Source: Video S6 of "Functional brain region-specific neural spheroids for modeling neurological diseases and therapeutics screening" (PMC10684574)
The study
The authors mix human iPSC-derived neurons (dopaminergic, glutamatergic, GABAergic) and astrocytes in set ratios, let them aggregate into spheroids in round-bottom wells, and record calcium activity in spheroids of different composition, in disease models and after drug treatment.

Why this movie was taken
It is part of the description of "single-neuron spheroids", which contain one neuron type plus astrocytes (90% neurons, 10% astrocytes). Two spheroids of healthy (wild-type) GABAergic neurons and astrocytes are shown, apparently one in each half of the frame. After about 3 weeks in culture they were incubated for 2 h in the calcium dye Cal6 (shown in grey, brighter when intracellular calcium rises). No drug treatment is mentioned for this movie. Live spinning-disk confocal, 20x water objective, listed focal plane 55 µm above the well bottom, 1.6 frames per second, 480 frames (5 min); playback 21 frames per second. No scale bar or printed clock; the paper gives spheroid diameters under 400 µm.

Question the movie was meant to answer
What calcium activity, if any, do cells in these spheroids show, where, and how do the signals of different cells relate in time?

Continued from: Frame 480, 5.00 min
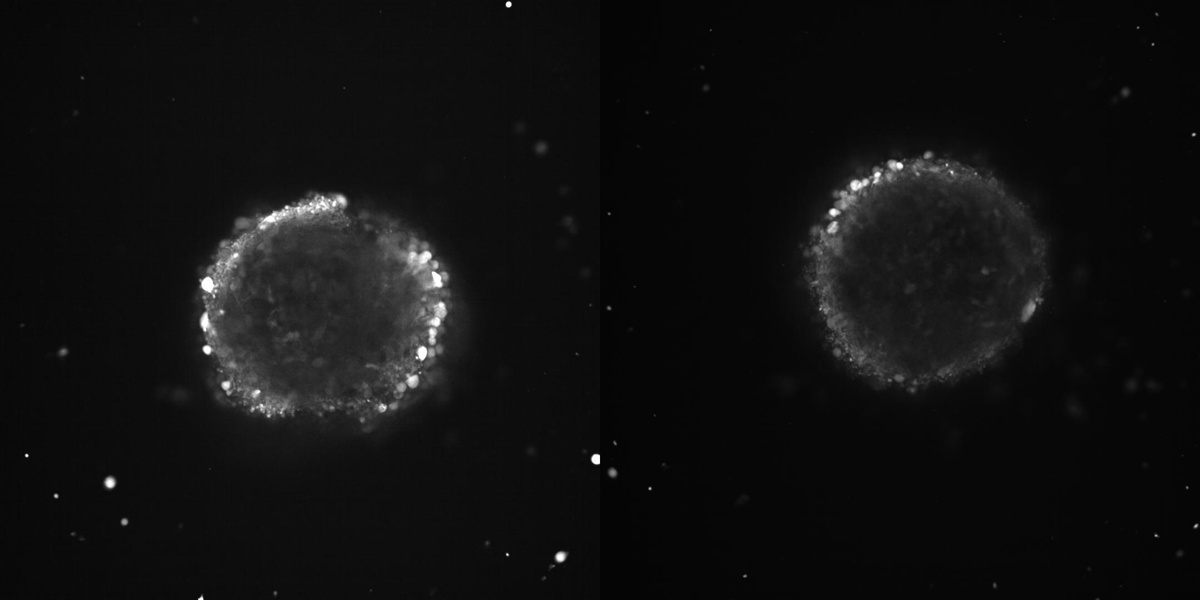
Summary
Each spheroid packs GABAergic neurons and about 10% astrocytes into a compact ball, and both are busy throughout. In the spheroid with the saturated patch, the whole core brightens and fades together about 33 times in 5 min. Gaps shorten from about 9 s to 8 s; each rise is about 8% in the mid-core and 15% toward one flank. Empty medium and a steadily bright core cell do not pulse, and the spheroid barely moves, so lamp flicker or focus drift is unlikely. One small core cell fires about 37 times, rising within one or two frames and decaying with a time constant near 2 s. A slender cell at the core–shell border fires about 44 times, unrelated to it.

In the second spheroid the shared core ripple is weaker and less regular, while many bodies keep their own rhythms: trains with long pauses, steady pulsing or broad slow rises. Some shell bodies in both spheroids pulse too. Under this activity the shells lose much of their signal, mostly in the first two minutes, probably through bleaching or dye loss.

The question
The movie answers much of it. Calcium activity is frequent and widespread, in core and shell, with well over a dozen clearly active bodies in each spheroid. Timing is mixed. One spheroid has a strong shared rhythm that reaches most of the core within about one frame, the other a weaker one, and many cells in both run independently. The small core cell follows the shared rhythm loosely: 62% of its events fall within four frames after a shared rise begins, against 34% expected by chance, and its first seven events all do.

Cal6 does not identify cell type, and scattered light from out-of-focus cells probably inflates how uniform the core looks. The movie cannot tell what couples the cells. GABA can depolarize young neurons, and iPSC-derived GABAergic cultures express the chloride importer NKCC1 strongly for weeks (PMC11275104). In other human neuronal spheroids, whose oscillations were drug-induced, gap junctions synchronized calcium without chemical synapses (PMC12607754). Stray excitatory neurons or astrocytic signalling are also possible.

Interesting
1. GABAergic spheroids without added glutamatergic cells pulse as a population. The authors' Cal6 movie of APOE4 GABAergic spheroids pulses every 9–12 s, and their GCaMP movie of wild-type ones every 7–8 s, clearest late, so the rhythm is unlikely to be a dye artefact. Confidence is high that the shared rhythm is real, low in its mechanism. Test: tetrodotoxin, a GABA-A blocker, bumetanide, glutamate-receptor blockers and gap-junction blockers in turn.

2. Two neighbouring structures at the second spheroid's shell burst together between silences lasting up to about 50 s, and an elongated shell cell pulses every 3–4 s. The shell is therefore not just stressed or dead material. Confidence is high in the activity, low in cell identity. Test: viability dye plus neuronal and astrocytic labels.

3. One narrow core body shows three slow rises about 55 s apart, beginning only after 2.6 min. This could be an astrocyte or a neuron releasing stored calcium. Confidence is high in the slow rises, low in their source. Test: store depletion and an astrocyte marker.

